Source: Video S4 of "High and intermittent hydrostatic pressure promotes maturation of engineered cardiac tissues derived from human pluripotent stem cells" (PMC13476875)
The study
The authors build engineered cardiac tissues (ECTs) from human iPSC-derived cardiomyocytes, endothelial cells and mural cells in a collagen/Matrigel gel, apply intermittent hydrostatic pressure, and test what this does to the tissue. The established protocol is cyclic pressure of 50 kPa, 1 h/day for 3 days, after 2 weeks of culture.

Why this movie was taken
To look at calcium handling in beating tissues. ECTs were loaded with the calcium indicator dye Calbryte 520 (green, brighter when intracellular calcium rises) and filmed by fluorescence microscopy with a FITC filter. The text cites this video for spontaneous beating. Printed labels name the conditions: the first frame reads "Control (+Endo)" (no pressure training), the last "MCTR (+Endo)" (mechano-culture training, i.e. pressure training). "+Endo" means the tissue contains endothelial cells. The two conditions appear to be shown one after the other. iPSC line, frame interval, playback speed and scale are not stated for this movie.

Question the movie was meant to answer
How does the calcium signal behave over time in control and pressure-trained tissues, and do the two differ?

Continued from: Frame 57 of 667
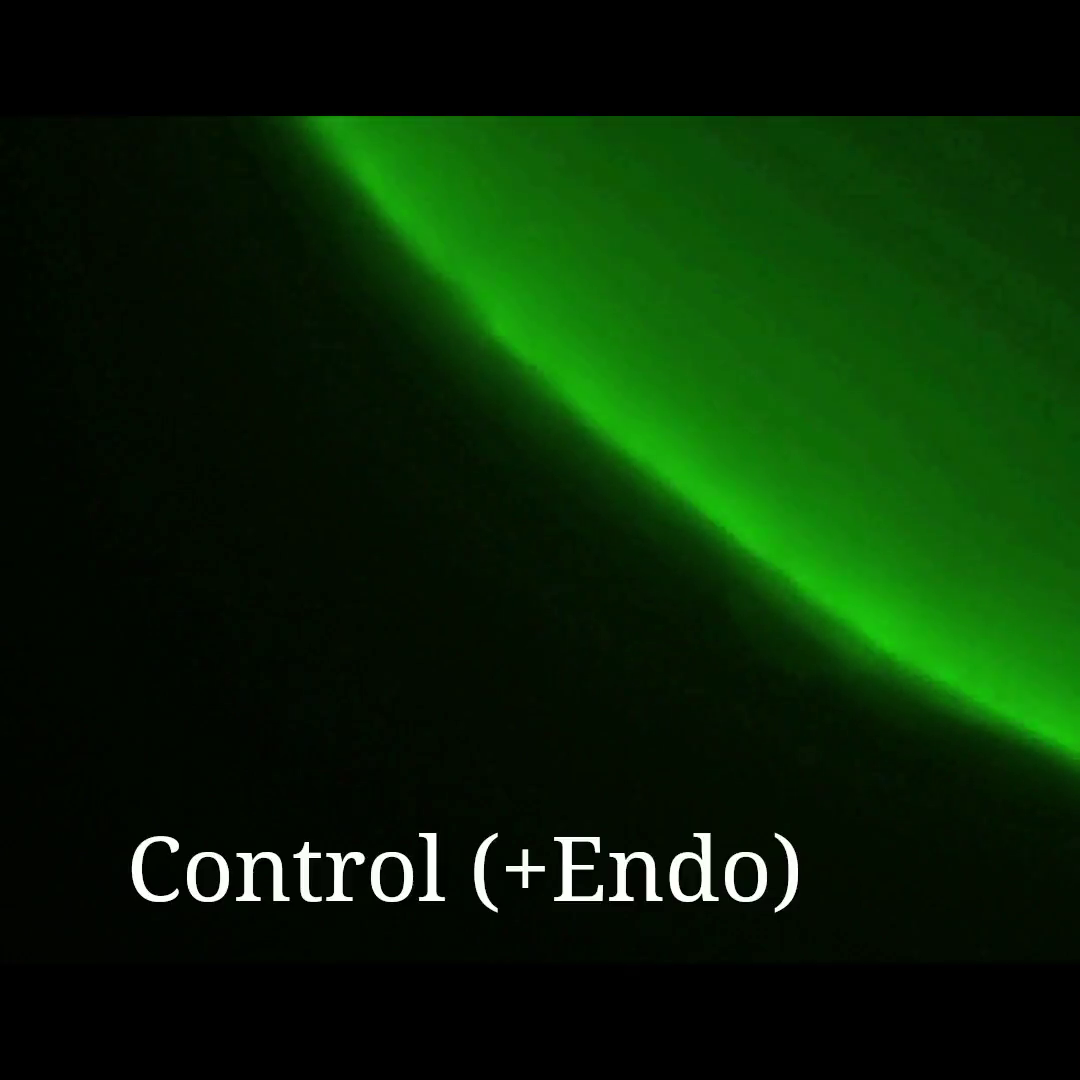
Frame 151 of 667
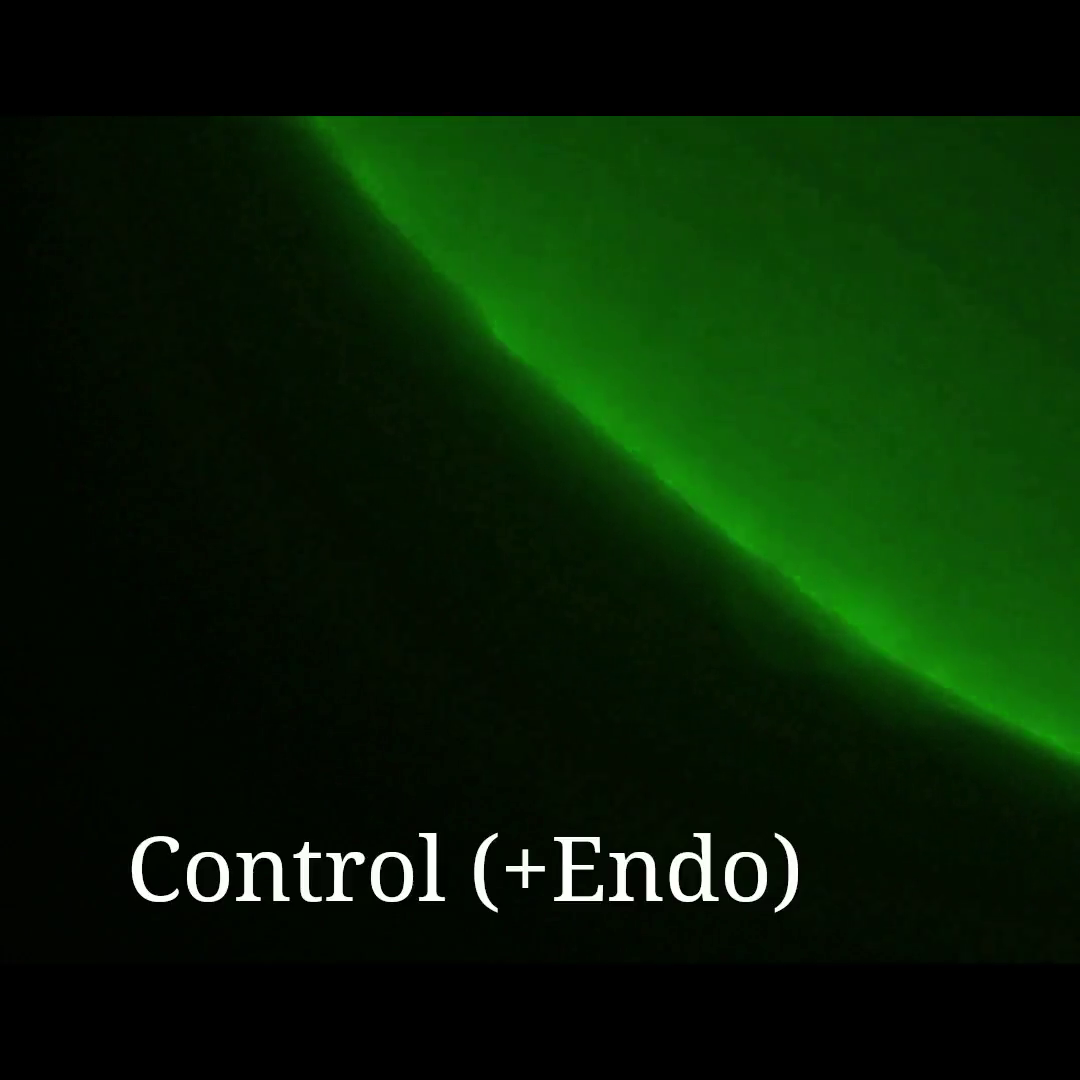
The control cardiomyocytes keep beating spontaneously: after the second transient they fire a third, with onset near frame 92, and a fourth, which they are clearing at frame 151. In the fourth beat Calbryte lies at its floor to about frame 131, peaks around 140 to 145 and has lost more than half of its rise by 151. The steep release and slower removal of the early beats are preserved.

The peak and diastolic floor stay close to the earlier ones. This suggests that SERCA and the exchanger still restore calcium between beats, with no obvious depletion of the stores, diastolic overload or dye loss.

The first three intervals are about 44, 42 and 40 frames, so the pacemaker is fairly regular and perhaps quickening slightly. The whole rim still rises and falls together, which fits stable coupling. Its edge looks crisper late in the transient, and the notch is farthest along the edge near frame 147, just after the calcium peak. Both fit contraction lagging calcium and shifting the tissue slightly, although the margin shows little inward movement.

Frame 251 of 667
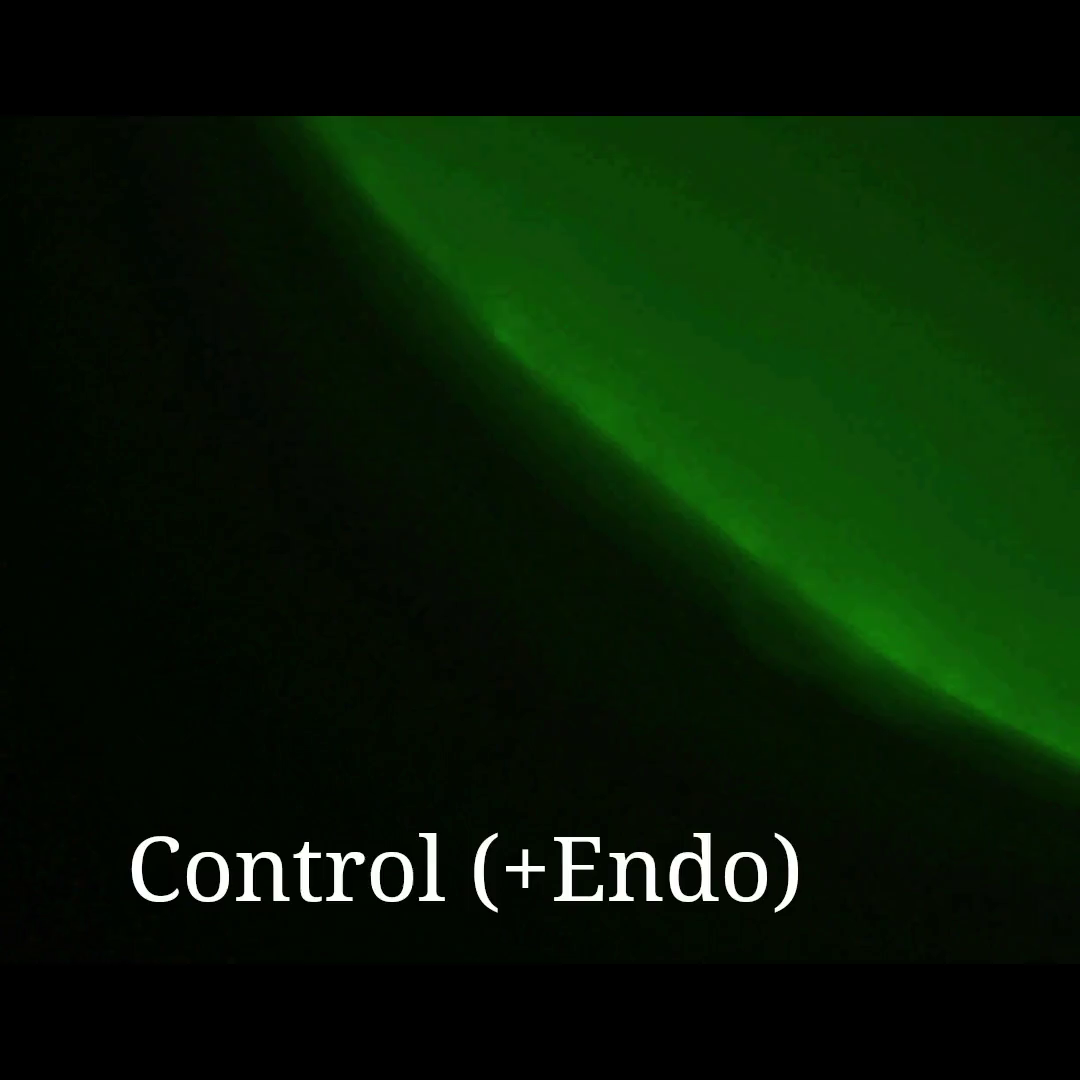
The control cardiomyocytes keep pacing themselves: they fire two more transients, with onsets near frames 174 and 216, and are back in diastole at frame 251. In the second of these, Calbryte along the rim is already high at frame 221, peaks near 225, falls fastest through about 236 and is close to its floor by about 243. That matches the earlier beats, so SERCA and the exchanger probably still clear each calcium load before the next beat.

The intervals here are about 42 and 41 frames, in line with the earlier 40 to 44, which points to a steady pacemaker with no dropped or extra beat.

The tissue edge sharpens as calcium falls (about frames 229 to 236), then softens again in diastole, and the notch is farthest along the margin near frame 231, after the calcium peak. Because both repeat what was seen around frame 150, they strengthen the idea that contraction lags calcium and shifts the tissue slightly. The margin itself is not pulled inward, and no part of the rim lags or re-fires.

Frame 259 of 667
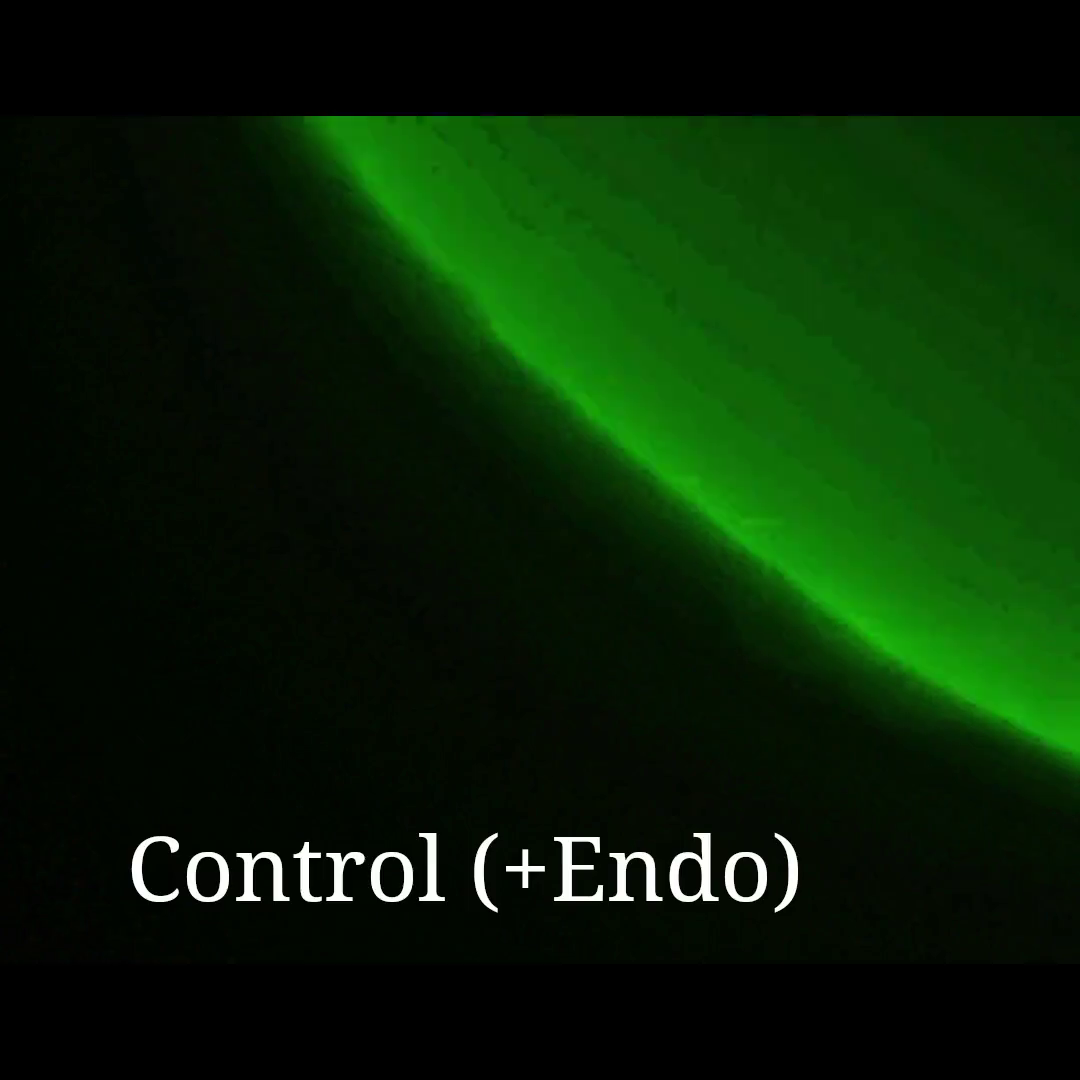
The control cardiomyocytes leave diastole and fire another calcium transient. Calbryte along the rim stays at its floor to about frame 257 and is far brighter by 259, so a new round of L-type entry and ryanodine-receptor release has just begun. The upstroke comes about 42 frames after the previous one, inside the 40 to 44 frames of the earlier intervals. That adds to the evidence for a fairly steady pacemaker.

The whole rim is high together, again well above the interior, although the first steps of the upstroke fall between these frames, so they cannot test for a fast wave.

The edge looks crisper at 259, before calcium has begun to fall. This one frame follows a run of nearly unchanged ones and carries banding of the image itself, so it is no evidence for or against contraction. The notch has hardly moved, which agrees better with shortening that still lags the calcium rise.

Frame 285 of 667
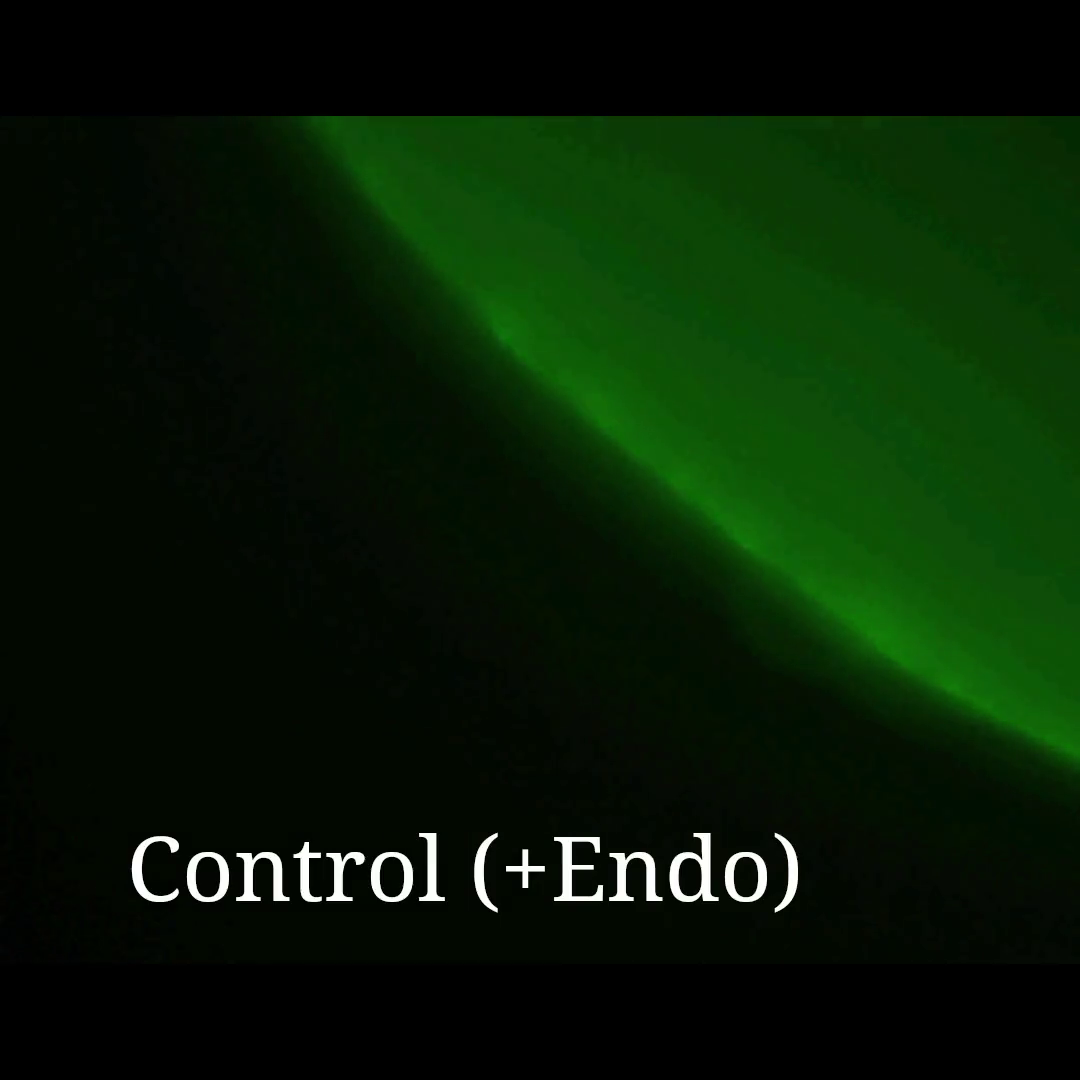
The control cardiomyocytes carry this beat through its peak and most of its calcium clearance. Calbryte along the rim is still rising at frame 259, peaks near 265 to 269, falls fastest between about 271 and 277, and approaches its floor by 285. Release thus outweighs removal until the plateau, and then SERCA and the exchanger bring calcium down, with the flattening expected as it becomes scarce. This peak comes about 42 frames after the one near 225, in keeping with a fairly steady pacemaker.

The whole rim peaks and dims together, with no lagging patch or after-release, so coupling still looks intact at this sampling.

The edge looks softer at peak calcium than around 273 to 277, when it is dimmer, so brightness alone does not explain the late crispness. The notch is also farthest along the margin near 271 to 273, as calcium starts down, and is back by about 277. Both again make contraction lagging calcium plausible, though the margin itself is hardly pulled inward.

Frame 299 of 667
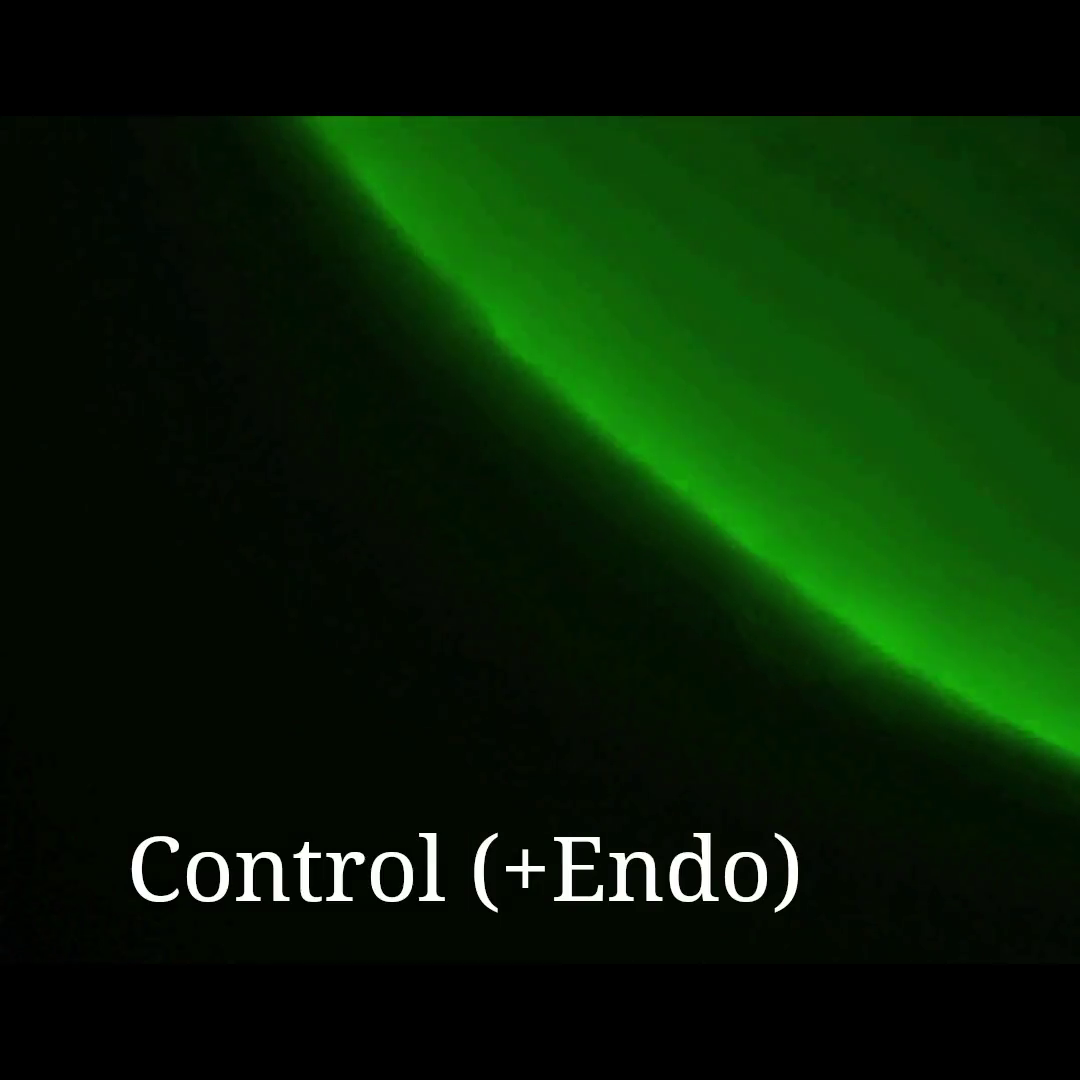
The control cardiomyocytes finish a short diastole and fire the next spontaneous calcium transient. Calbryte along the rim barely falls from frame 285 to 292, so SERCA and the exchanger have brought calcium close to its floor before release starts again. It is partly raised by 297 and much brighter by 299, which places the onset between 292 and 297. A pacemaking group has probably reached threshold again, with L-type entry recruiting ryanodine-receptor release.

The cells were at a similar point of their upstroke at frame 259, so the cycle is again about 40 frames. This adds a directly followed interval to the case for a steady pacemaker.

Frame 297 catches the upstroke midway, and the whole visible rim is partly raised, with no stretch still at rest. That argues against a slow wave along the margin and supports tight coupling, though scattered light could blur small delays. The margin stays in place, as expected if shortening lags calcium or is small here.

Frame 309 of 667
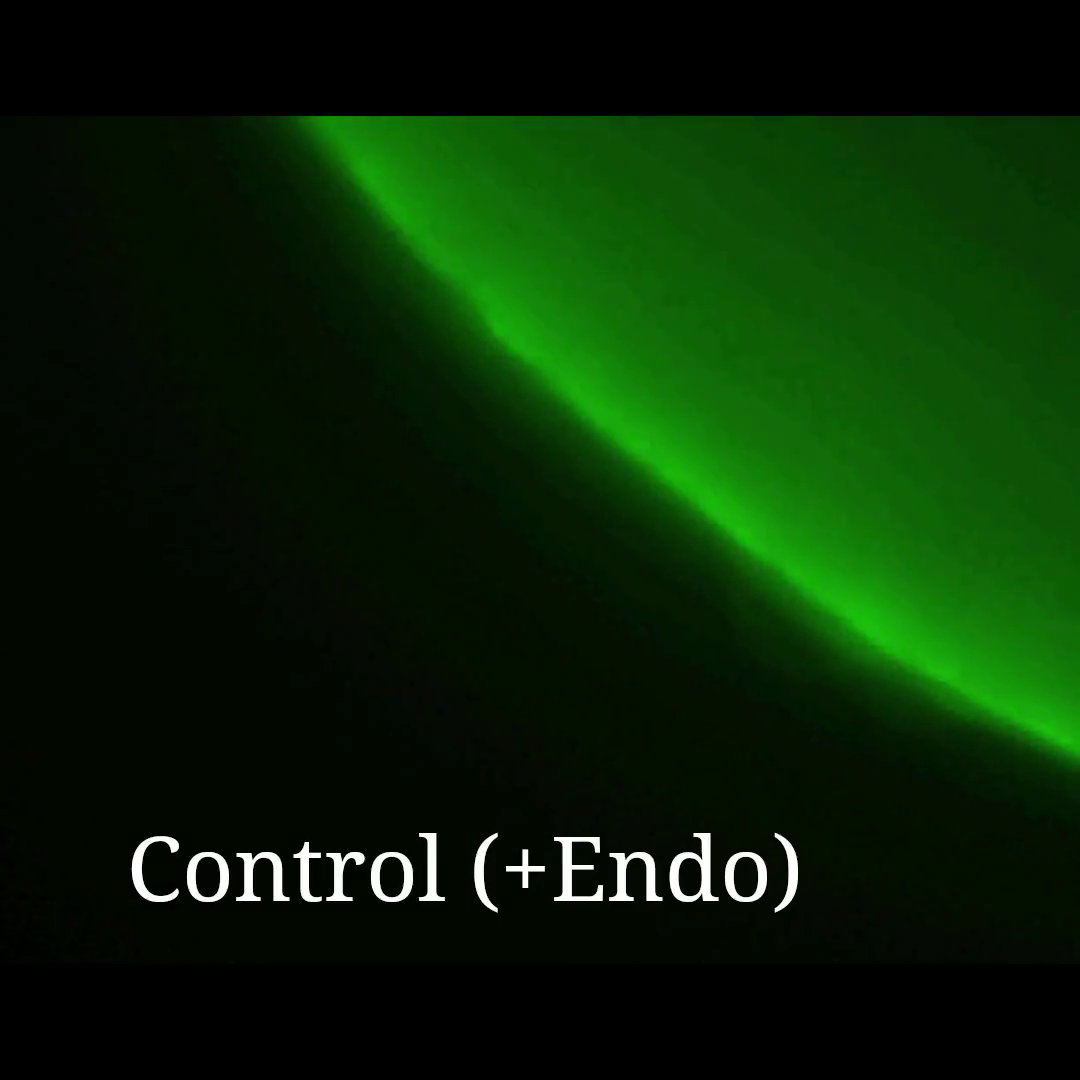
The control cardiomyocytes carry this transient through its peak, and clearance of calcium starts to win over release. Calbryte along the rim keeps rising from frame 299 to about 304, changes little to 307, and by 309 has slipped by less than a tenth of its rise, so removal by SERCA and the exchanger has just begun to outweigh release. The peak comes about 40 frames after the one near 265 to 269, so the steady cycle now shows in both upstrokes and peaks.

The whole visible rim reaches its plateau together, and the interior gains much less, as in earlier beats.

The notch keeps sliding along the margin between about frames 303 and 309, although Calbryte has already stopped rising. This again fits contraction lagging calcium. The movement is under 1% of the field width and the margin itself hardly moves inward, so shortening visible here remains small.

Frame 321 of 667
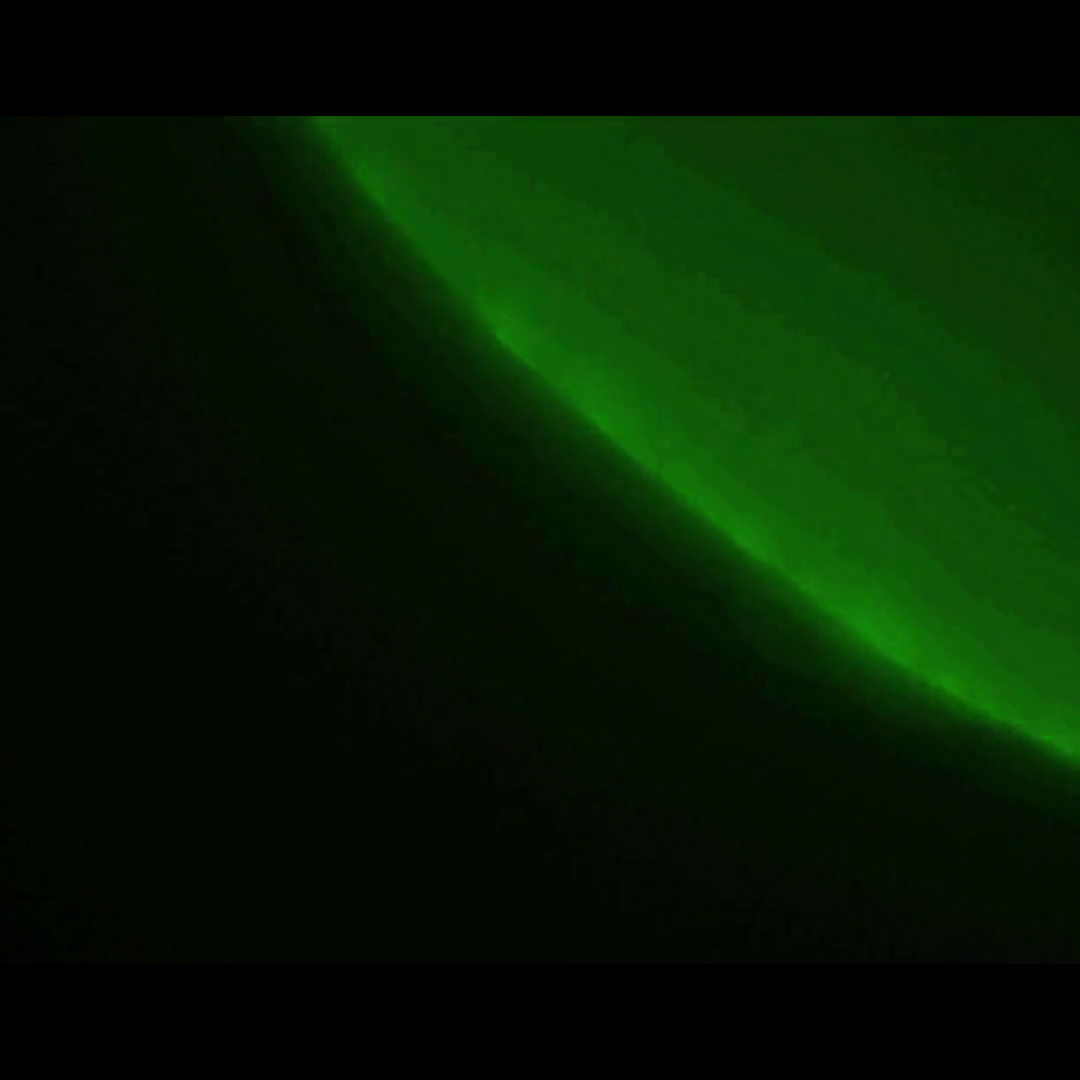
The control cardiomyocytes clear most of this transient's calcium. Calbryte along the rim is already falling at frame 311, drops fastest between about 311 and 315, then falls more slowly to 321, when roughly a sixth of the rise remains. Once release ends, SERCA and the exchanger take calcium down quickly while it is high and more slowly as it becomes scarce, although slow unbinding from the dye may lengthen the tail. The fast phase comes about 40 frames after that of the previous beat, so recovery keeps the same cycle as the upstrokes and peaks.

The whole visible rim dims together, with no lagging or re-firing patch, which fits intact coupling. The notch stays displaced along the edge to about 315 and is back by 321, so relaxation again trails the start of the calcium fall, with little inward or outward shift of the margin.

The "Control" label is gone by 321, but the same margin continues its decay without a break, so this is almost certainly still the untrained tissue, not yet a comparison with training.

